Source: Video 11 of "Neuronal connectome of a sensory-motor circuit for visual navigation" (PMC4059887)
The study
The authors trace the neurons linking the four eyes of the larva of the marine worm Platynereis dumerilii to its muscles and ciliary bands by serial electron microscopy, and test how the eyes control swimming in response to light.

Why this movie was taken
It looks at muscle activity during light stimulation. A 3-day-old larva is held between slide and coverslip, ventral side in view, eyes said to be out of focus. Eggs were injected with RNA for the calcium sensor GCaMP6, expressed ubiquitously (brighter when calcium rises). Panels appear to be, left to right: transmitted light (DIC), GCaMP6 in grey, and overlay with GCaMP6 in cyan. The circle marks the area lit with a 488 nm laser to stimulate the right eyes; the DIC image is brighter overall while this light is on. Frames are 0.57 s apart. Scale bar 50 µm. A companion movie shows a dorsal view; file number and caption point to the ventral one.

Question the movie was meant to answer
Does calcium change in the ventral longitudinal muscles when the eyes on one side are lit, and if so when and where?

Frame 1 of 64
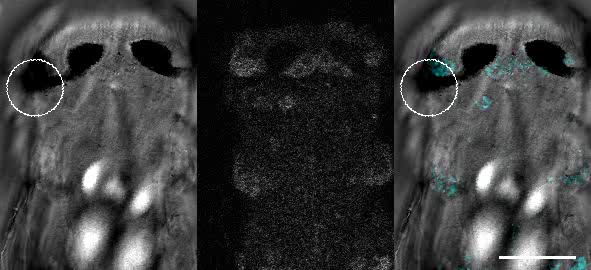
The head-on-trunk body of a 3-day *Platynereis* larva steers by comparing light between the eyes of its two sides. From the wiring reported in this study, eye photoreceptors pass signals through brain interneurons to motor neurons that reach ciliary bands and the longitudinal muscles running along the trunk. One-sided shortening of these muscles bends the body and turns a swimming larva. The experiment asks whether lighting the right eyes alone, inside the circle at the side of the head, drives this pathway as far as muscle. Since contraction is triggered by a rise in cytoplasmic calcium, GCaMP6 in a muscle should brighten when its motor input arrives.

For now the ventral muscles appear quiet: GCaMP6 is dim along both flanks of the trunk, with no bright longitudinal band. Stronger signal sits in patches in the head, in one small spot behind it, and at both sides of the trunk; because the sensor is in all cells, these may reflect higher expression or resting calcium as well as activity, and I cannot name the cells. The bright ovals in the trunk midgut are probably lipid droplets of the yolk cells. A single frame cannot show whether the stimulus is already on, so I take this as a provisional baseline.

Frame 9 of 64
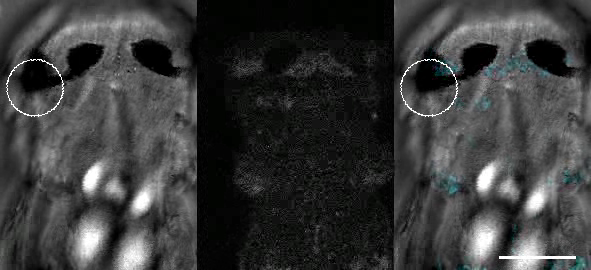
The larva stays at rest through these 4.6 seconds: no longitudinal muscle shows a calcium rise, and the trunk does not shorten or bend. Both flanks remain as dim in GCaMP6 as at the start, and the midgut droplets, which a contracting body wall would push aside, hold their positions. The transmitted-light image shows no step in brightness, so the eye laser has not switched state; most likely it is still off and this is the unstimulated baseline.

The patches in the head and at the sides of the trunk persist in the same places without pulsing, which fits steady sensor expression or resting calcium better than bursts of activity. Their slight fading is shared across unrelated tissues, so I would put it down to bleaching or video compression rather than a coordinated fall in calcium. The quiet flanks suggest that being held under the coverslip is not, by itself, making these muscles fire continuously.

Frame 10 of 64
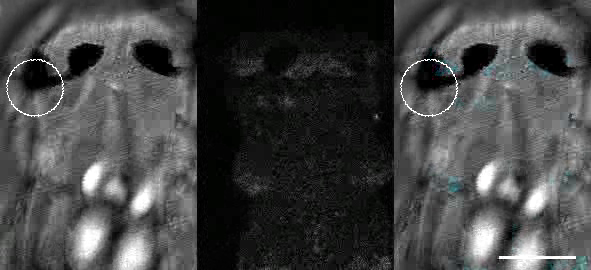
The right eyes have probably just begun receiving the stimulus: the whole transmitted-light image becomes brighter in this single 0.57 s step, the expected sign that the 488 nm laser is on. The brightening covers unrelated tissues alike, so it marks the light and not a response of the larva.

The ventral longitudinal muscles have not visibly answered yet. Both flanks stay dim in GCaMP6, the head patches hold their places without brightening, and the midgut droplets stay put, so no contraction is pulling on the body wall. The photoreceptors may already be signalling, but the eyes are out of focus and this view cannot show it. The signal must still cross several synapses in the brain before reaching motor neurons, and muscle calcium must then build up enough for GCaMP6 to report it. A missing signal in the first lit frame therefore does not argue against a response; the next few frames will be the test.

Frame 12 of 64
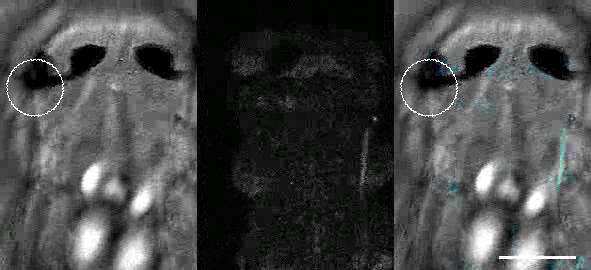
A ventral longitudinal muscle on the larva's left flank, opposite the lit right eyes, has raised its calcium and is already pulling on the body. GCaMP6 now marks a thin band about 40 µm long, parallel to the body axis, where the flank was still dim one frame earlier, and a much weaker signal continues behind it toward the tail. The rise came roughly 0.8 to 1.4 s after the light came on, long enough for the signal to cross several synapses and for the sensor to respond. It fills the length within one 0.57 s step, too fast here to see where it began.

The illuminated side stays dark, and the head patches do not brighten, so stray laser light is an unlikely cause. Tracing in other work shows motor neurons that cross the midline before descending to longitudinal muscles (PMC12387772), a likely route from the right eyes to the left flank, though a spontaneous twitch remains possible until the pattern repeats or tracks the light. Contraction shows in the same frame: the left dark head structure shifts about 2.4 µm toward the tail and 1.5 µm to the left, the right one moves less than half as far, and the front midgut droplet slips about 0.5 µm to the right. The head is therefore tilting left, away from the light.

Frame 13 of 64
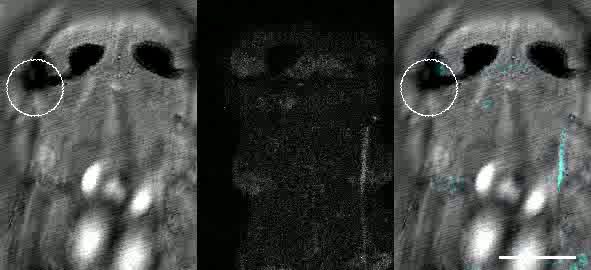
The left ventral longitudinal muscle is still raising its calcium, so the response to the lit right eyes is sustained rather than a one-frame flicker. GCaMP6 is brighter along the band seen before, and the weak tailward signal is now clear enough to read as a line, roughly doubling the visible length to about 80 µm. Because that stretch was already slightly raised one frame earlier, activation of the whole length together, with a weaker part behind, fits better than calcium creeping backward. The ventrolateral muscle is a chain of separate cells in successive segments (PMC9876572), so the bright and faint stretches may be different cells, although these frames do not show cell borders.

The right flank shows no matching band, and the head patches have not risen with the muscle, so the activity remains one-sided. The head is still tilted to the left, but the shift has eased to about 1 µm while calcium keeps climbing. Tension in the body wall or the grip of the coverslip may be pushing the head back against a force that is not yet steady.

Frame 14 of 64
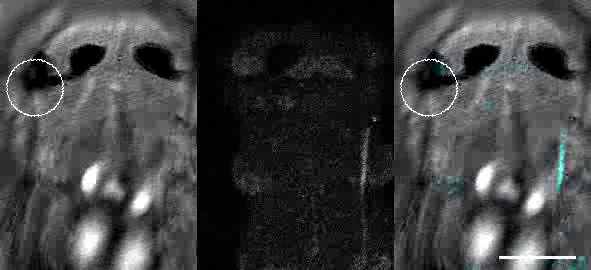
The left ventral longitudinal muscle keeps building calcium in a third active frame. GCaMP6 along the front stretch is about a fifth brighter than one frame earlier and more evenly filled toward the head, while the fainter tailward line barely gains. Entry and release of calcium are therefore still outpacing removal in front, and there is no plateau yet.

The stimulus to the right eyes has just ended. The head is still brightly lit in transmitted light but most of the trunk is back at its unlit level, as expected if the laser went off partway through the scan of this frame, about 2.5 s after it came on. A muscle signal that lingers from here need not mean continuing motor drive: calcium takes time to clear, and GCaMP6 releases it slowly. A prompt decay would tie the activity to the light.

The head leans left again, its left dark structure about 2 µm tailward of rest and the midgut droplets about 0.6 µm to the right, so the active muscle is bending the body away from the lit side. The right flank remains dark.

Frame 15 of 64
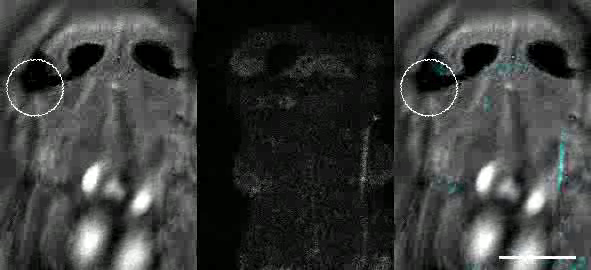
The left ventral longitudinal muscle has begun to clear its calcium now that the right eyes are no longer lit. The transmitted-light image is at its unlit level across head and trunk, which confirms that the laser went off during frame 14, after about 2.5 s.

GCaMP6 along the muscle has lost roughly a quarter of its peak rise, though the whole front stretch remains visible and the tailward line persists faintly. A gradual fall is expected if motor drive stops while pumps return calcium to stores and the sensor releases it slowly.

The body relaxes faster than the sensor dims: the left dark head structure has already moved from about 2 µm to less than 1 µm tailward of rest, and the midgut droplets drift back toward the left. Force may fall as soon as calcium drops below what contraction needs, while slow GCaMP6 release keeps the band bright. The right flank is still dark, so the response remains one-sided.

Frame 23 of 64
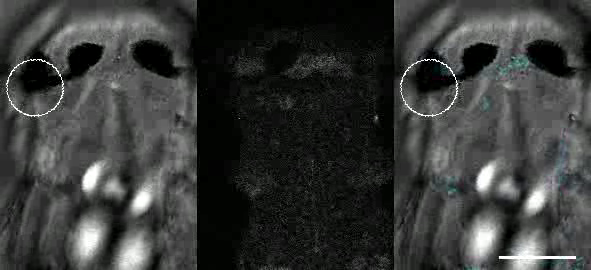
The left ventral longitudinal muscle has returned its calcium to near rest, continuing the decline that began at frame 15. GCaMP6 along the front stretch is still clear at frame 16, only a faint thread by frame 18 and almost lost by frame 19, then stays down. The tailward line fades over the same period, with no clear sign that one part clears before the other. The transmitted-light image stays at its darker level, so the right eyes have remained unlit.

The muscle therefore clears within about 3 s of the light ending, probably as motor drive stops and pumps return calcium to stores. Slow release by GCaMP6 means the calcium itself probably fell sooner. Rise and fall both following the light strengthen the case for an eye-driven response, but one cycle cannot exclude a coincidental twitch.

The head settles back over the same seconds, its left side about 0.5 µm from rest at frame 16 and within 0.2 µm by frame 21, so the pulse of calcium came with a small, reversible bend away from the light. The right flank stays dark throughout.

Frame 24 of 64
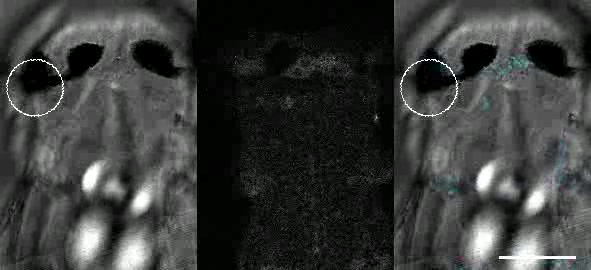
The left ventral longitudinal muscle remains near its resting calcium level just as the right eyes come under light for a second time. Only the tailmost strip of the transmitted-light image brightens and takes on fine striping, while the head and most of the trunk are still at their unlit level. As the image is built line by line from the head backward, the laser most likely came on during the last moments of this frame, about 13.6 s into the movie. The striping is therefore a sign of the light and not of beating cilia or contraction.

No bright GCaMP6 band returns along the left flank, and the right flank is also quiet. This is expected, because the muscle was scanned before the light arrived. The faint trace left in the overlay does not strengthen, and the tiny bright point beside the head was already there, so its slight brightening is too small to call a response. The head is at its rest position, so the second trial begins from a relaxed body.

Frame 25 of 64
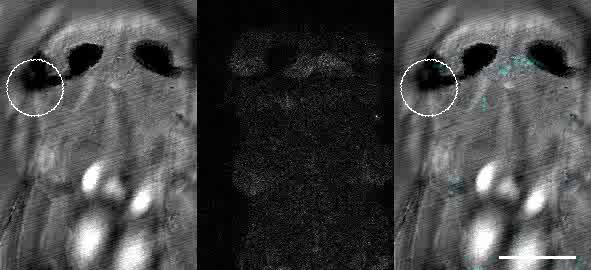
The right eyes are now under light for the whole of this frame: the transmitted-light image brightens across head and trunk together, as it did at the first stimulus, and fine diagonal striping crosses unrelated tissues all over the field, marking the laser and not a response of the larva.

The left ventral longitudinal muscle has not answered yet. GCaMP6 shows no band along it, and even the faint trace left in the overlay has gone, so this second trial starts from a muscle near resting calcium. The right flank is equally quiet, and neither the head nor the midgut droplets show a bend. Last time the muscle stayed silent for at least 0.8 s after light onset, so silence now, about 0.4 s after onset, is expected. A left-sided rise within the next few frames would argue strongly against a coincidental twitch.

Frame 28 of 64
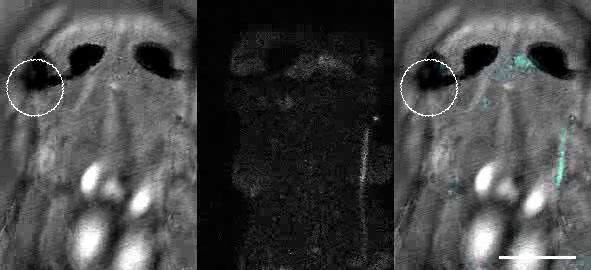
The left ventral longitudinal muscle has raised its calcium again under the second illumination of the right eyes, as an eye-driven pathway predicts, and it bends the body again. A faint GCaMP6 thread appears at frame 26, is a clear band at frame 27, and brightens and reaches slightly farther toward the head at frame 28. The first trace comes about 0.4 to 1.0 s after light onset, no later than in the first trial, on the same side and along the same stretch of muscle, so a coincidental twitch is now unlikely.

The fainter tailward line emerges together with the front band, covering about 85 µm in all. This again favours near-simultaneous activation along the muscle, with a weaker or less visible posterior part.

The head starts to tilt at frame 26 with the faint thread, and by frame 28 its left dark structure sits about 1.5 µm tailward and 1 µm to the left of rest, while the front midgut droplet has moved about 0.9 µm to the right. The bend thus grows with muscle calcium and points away from the light, though it is smaller than in the first trial. The right flank stays quiet. The left part of the central head patch is now brighter than its right neighbour, but as a gradual change it shows no sharp answer to the light.

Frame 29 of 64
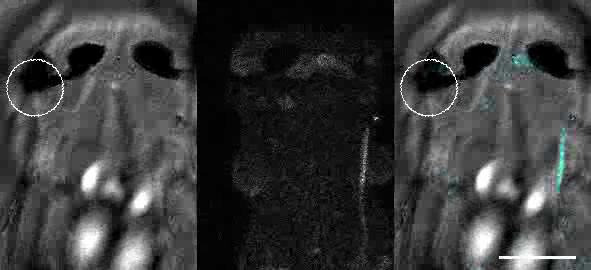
The left ventral longitudinal muscle is near the peak of its calcium rise, although the light on the right eyes has just ended. The transmitted-light image drops to its unlit level over the whole field and loses the fine striping that came with the laser. The second stimulus therefore lasted about 2.3 s, close to the 2.5 s of the first.

GCaMP6 fills the front stretch somewhat more evenly, but its brightest part gains little and the faint tailward line persists. Calcium entry and release are therefore probably close to balance with pumping. Any signal after lights-off may reflect motor drive that has not yet died away, calcium not yet cleared or slow release by the sensor. If the first trial is a guide, the band should fade over the next 3 s.

The body has already begun to straighten: the left side of the head recovers from about 1.5 to 1.1 µm of tailward shift while the band is still at its brightest, as it also did after the first light. The right flank stays quiet, and the head patches change little.

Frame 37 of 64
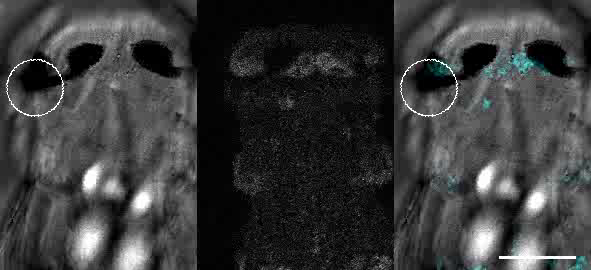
The left ventral longitudinal muscle has cleared its calcium a second time, on nearly the same schedule as after the first light pulse. GCaMP6 is still a clear band one frame after the end of illumination is seen. It thins by frame 32, is a faint thread at frame 33 and is almost lost by frame 34, about 3 s after the light ended. The tailward line fades together with the front stretch. With the rise also repeated, this makes eye-driven excitation much the best explanation, with calcium removal and slow sensor release probably setting the decay.

The head returns with it, its left side moving back from about 0.6 µm at frame 30 to near rest by frame 32, again ahead of the last GCaMP6 signal. The right flank shows no band, so there is no sign of a rebound on the lit side.

The head and trunk-side patches grow somewhat clearer on both sides as the muscle fades, which argues against bleaching as the cause of their early fading. The rounded left part of the central head patch gains most and is now about 1.4 times as bright as its right counterpart, whereas it was slightly dimmer at the start of the movie. This slow rise could be calcium in a head cell or a small change of focus, and it does not follow the light pulses.

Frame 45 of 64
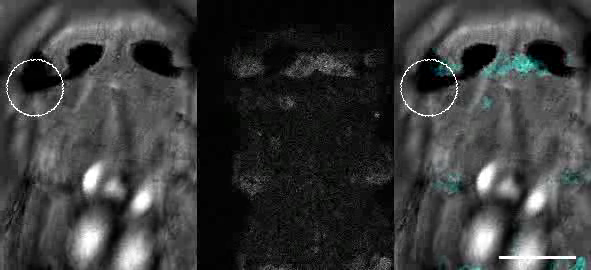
The left ventral longitudinal muscle stays at rest through these 4.6 seconds, with no GCaMP6 band along either flank and no bend displacing the head or the midgut droplets. The transmitted-light image shows no step up, so the right eyes are still unlit.

This silence is informative. The first two calcium rises came about 15 frames (8.5 s) apart, so a muscle twitching on its own rhythm should have fired again near frame 42. It did not, which favours control by light over a spontaneous rhythm that happened to match the first two stimuli.

The central head patch brightens further in darkness, its two halves by similar proportions, with the left still about 1.4 times the right; the trunk-side patches change little. Slow activity in head cells or a slight focus change could do this, but it proceeds without the eye light, so it is not a response to the stimulus. A small dark spot sits at the midline behind the head from frame 38, then fades by frame 45. It could be slight movement around the mouth or a passing particle; no muscle calcium accompanies it.

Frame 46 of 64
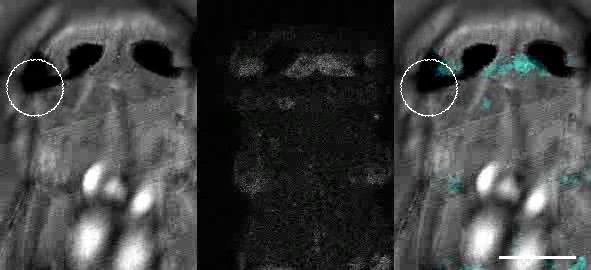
The right eyes come under light for a third time partway through this frame: the transmitted-light image brightens and takes on fine striping from the middle of the trunk backward, while the head is still at its unlit level. As the image is built line by line from the head, the laser came on about halfway through the 0.57 s scan, near 25.9 s.

The left ventral longitudinal muscle has not answered yet. GCaMP6 shows no band along it, and the faint haze beside the midgut droplets in the overlay was already there one frame earlier. The muscle was scanned no more than about 0.2 s after the light arrived, when any signal from the photoreceptors would still be crossing the brain, and it starts this trial near resting calcium, as before. The right flank is quiet, and the head has not moved.

This onset comes about 12 s after the second, against about 8.5 s between the first two. A left-sided rise within the next two or three frames would thus follow the light despite the changed interval, further weakening the idea of an internal rhythm.

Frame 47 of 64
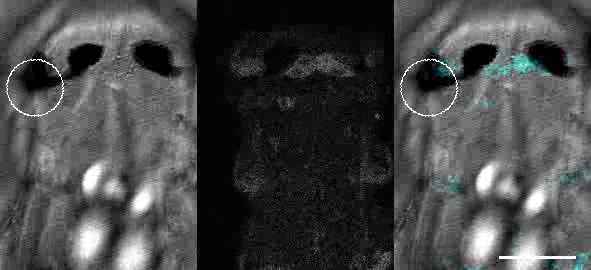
The left ventral longitudinal muscle has begun to raise its calcium for the third time. A thin, faint GCaMP6 line now runs along the left flank over both the front stretch and the tailward part, about a fifth as strong in front as the earlier peaks but well above the usual flicker, though the overlay does not yet show it. Both parts lift together, which again fits activation of the whole length at once.

The transmitted-light image is now bright and finely striped from head to trunk, so the laser is on throughout this frame. The muscle was scanned about 0.6 s after light onset. In the first trial it was still silent at about 0.8 s, so the response may be starting sooner this time, although one frame of faint signal is thin evidence.

The right flank is quiet, and the head and midgut droplets show no bend yet. Calcium has probably not risen enough to drive measurable shortening. If this is the start of a response, a clear band and a tilt of the head to the left should follow.

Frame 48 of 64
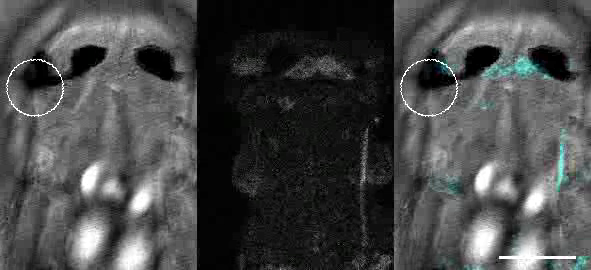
The left ventral longitudinal muscle has turned the faint line of frame 47 into a strong calcium rise, its third. GCaMP6 now marks the same bright front stretch with its fainter tailward line, about 80 µm in all. The rise began within about 0.7 s of light onset although the dark interval was longer, so the response follows the light rather than an internal rhythm. Front and tailward stretches brighten in the same frames, again favouring near-simultaneous activation.

The larva bends with it, more than in the two earlier trials. The left of the paired dark head structures moves about 3.3 µm closer to the tail and 1.5 µm to the left, the right one only about 1 µm tailward, and the front midgut droplet shifts about 1 µm toward the right. The head was still at rest one frame earlier, so force followed the first calcium rise within 0.57 s. Left-sided shortening tilts the head this way, away from the light, as a larva avoiding light would turn. The right flank stays quiet.

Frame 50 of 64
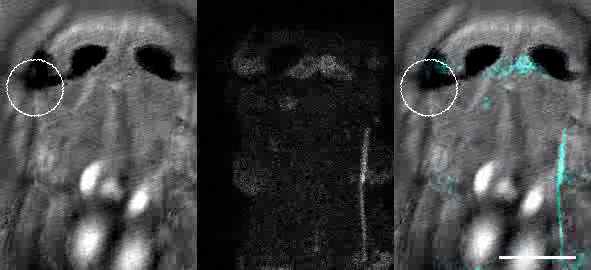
The left ventral longitudinal muscle is still raising its calcium, making this a sustained response like the first two and the strongest so far. GCaMP6 fills the front stretch evenly, and the tailward line roughly doubles from frame 48 to frame 50, until the overlay shows one continuous strand about 85 µm long. This posterior part is now about two and a half times as bright as at its earlier peaks, so more of the muscle is taking part or its drive has grown with repetition. As both parts were already visible together before, this looks like growing calcium in place rather than a wave moving backward.

The right eyes go dark again near the end of frame 50: the tailmost part of the transmitted-light image is back at its unlit level while head and front trunk are still bright, giving a stimulus of about 2.5 s.

The bend eases to about half at frame 49 and returns at frame 50, when the left side of the head lies about 3 µm tailward of rest and the midgut droplets 1.7 to 2 µm to the right. The first trial showed the same dip, so the pull may be unsteady against the coverslip. The right flank stays quiet. The rounded bright area in the left part of the central head patch persists, as part of its slow rise.

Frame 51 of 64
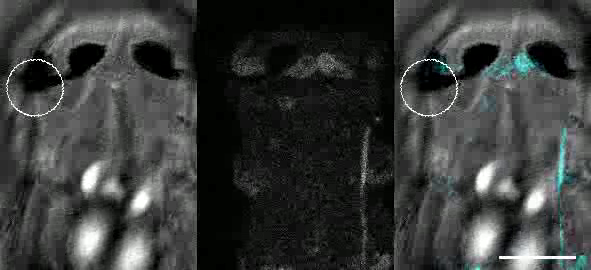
The left ventral longitudinal muscle has begun to relax now that the right eyes are dark. The transmitted-light image is at its unlit level everywhere and has lost its fine striping, confirming that this third stimulus ended late in frame 50. GCaMP6 still marks the front stretch, only slightly more weakly overall, and the tailward line has lost about a fifth of its signal, as early calcium clearance would look.

The body recoils clearly. The left dark head structure moves about 1.7 µm back toward the head, and the midgut droplets return 1 to 1.5 µm toward the left. More than half of the bend is undone while most of the GCaMP6 signal remains. Slow GCaMP6 release would make the signal outlast the fall in calcium, and force may also drop before calcium is fully cleared. Reversal with the end of the light, on the side of the active muscle, makes this an active bend rather than drift.

The right flank stays quiet. The rounded bright area in the left part of the central head patch is unchanged by the end of the light.

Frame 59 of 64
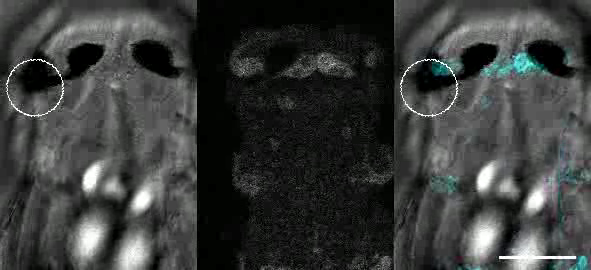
The left ventral longitudinal muscle has cleared its calcium for the third time, on the same schedule as before. GCaMP6 is already weaker at frame 52, only a thread at frame 54 and almost lost by frame 55, about 3 s after light left the right eyes. The tailward line fades with the front stretch, with no sign of a wave in either direction. Such a repeatable decay suggests that motor drive stops promptly each time, leaving calcium pumping and slow sensor release to set the tail. The faint outline left in the overlay has little counterpart in the GCaMP6 panel by the end, so it is probably a compression remnant.

The head completes its recoil over the same frames, its left side going from about 0.7 µm at frame 52 to 0.3 µm or less from frame 55, again ahead of the fading GCaMP6. The third cycle of bend and recovery thus ends with the body back at rest. The right flank stays quiet, so this trial too ends without a rebound on the lit side.

The head and trunk-side patches again look fuller on both sides. The left part of the central head patch remains about 1.6 times as bright as the right, after a slow climb that shows no step at any light pulse.

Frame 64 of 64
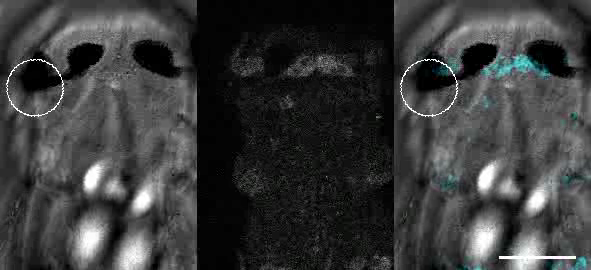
The left ventral longitudinal muscle ends the movie at rest, with GCaMP6 showing no band along either flank, and with the head and midgut droplets near their rest positions. The faint left outline disappears from the overlay at frame 61 with no matching fall in GCaMP6, which supports reading it as a compression remnant.

The right eyes were not lit again. Fine texture returns at frame 61, but the transmitted-light image stays at its unlit level in head and trunk alike, with nothing like the step of the three stimuli, so the texture is only a refreshed picture. A silent muscle in darkness is what an eye-driven pathway predicts, and this silence says nothing about adaptation.

The small bright point lateral to the front end of the muscle, visible on and off since early in the movie, flashes up at frame 63 and dims by frame 64. It is too compact for the muscle response and may be a particle or a speck in the skin. The head and trunk-side patches fade unevenly, with no eye-specific pattern.

Overall, three light pulses gave three left-sided calcium rises and three bends of the head away from the light, strong evidence for an excitatory pathway from the right eyes to the opposite ventral muscle.

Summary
In the Platynereis larva, eye photoreceptors drive brain interneurons and motor neurons that reach the trunk muscles. Light on the right eyes repeatedly excites a ventral longitudinal muscle on the opposite, left flank. The muscle rests until the first light (about 5.2 s, frame 10) and has raised its calcium by frame 12. It stays active until light-off near 7.7 s and is almost clear about 3 s later. The cycle repeats with light from about 13.6 to 16.0 s and from 25.9 to 28.4 s, each time almost clear about 3 s after light-off. The delay, between about 0.4 and 1.4 s in the first two trials and under about 0.7 s in the third, leaves time for several synapses, muscle calcium build-up and sensor response; calcium pumping and slow GCaMP6 release probably shape the decay.

The larva bends in all three trials. The left side of the head moves tailward by about 2.4, 1.5 and 3.3 µm and the head tilts to the left, away from the light, while the front midgut droplet slips to the right. The bend starts with or within one frame of the calcium rise and reverses faster than GCaMP6 dims. The muscle ends at rest (35.9 s).

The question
Yes: calcium rises in a ventral longitudinal muscle, but on the side opposite the lit eyes. The movie answers when and where clearly for this larva and view. Frames 12 to 14, 26 to 29 and 47 to 50 show the left band after light onset; frames 1 to 9, 37 to 45 and 59 to 64 show rest in darkness. Unequal dark intervals argue against an internal rhythm, and there is no fourth stimulus. The companion dorsal movie shows the same pattern, with left-sided muscle calcium rising at each of five right-eye pulses and none on the right.

The movie answers only partly how the signal travels, because neurons are not followed. Motor neurons that cross the midline and innervate opposite longitudinal muscles are known from tracing (PMC12387772) and are the likely last step. Without left-eye or off-eye illumination, the movie cannot show mirror symmetry or exclude other light-sensitive cells near the circle.

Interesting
1. Front and tailward stretches rise and fall together, without a visible wave, though the muscle is a chain of segmental cells (PMC9876572). Common motor input is likely, as single motor neurons make up to 68 synapses on trunk longitudinal muscles (PMC4477197). Moderately sure, as sampling is slow; fast line scans and motor-neuron ablation would test it.

2. The right flank shows no response, even at light-off. Drive may be strictly crossed, with or without inhibition of the lit side; a resting muscle cannot reveal inhibition. The silence is fairly certain in this focal plane, its cause is not. Lighting either side while imaging both flanks and recording muscle voltage would help.

3. The third response is the strongest: the tailward stretch is about two and a half times as bright as before, the bend is largest, and the rise seems to begin sooner than in the first trial. Repeated light may sensitise the pathway. Tentative with three trials in one larva; many pulses at fixed and varied intervals would test it.

4. The left part of the central head patch slowly doubles in brightness, while its right counterpart gains about a third or less. The rise does not step with the light. It may be calcium in a head cell or a focus change; a stack through the head would tell.

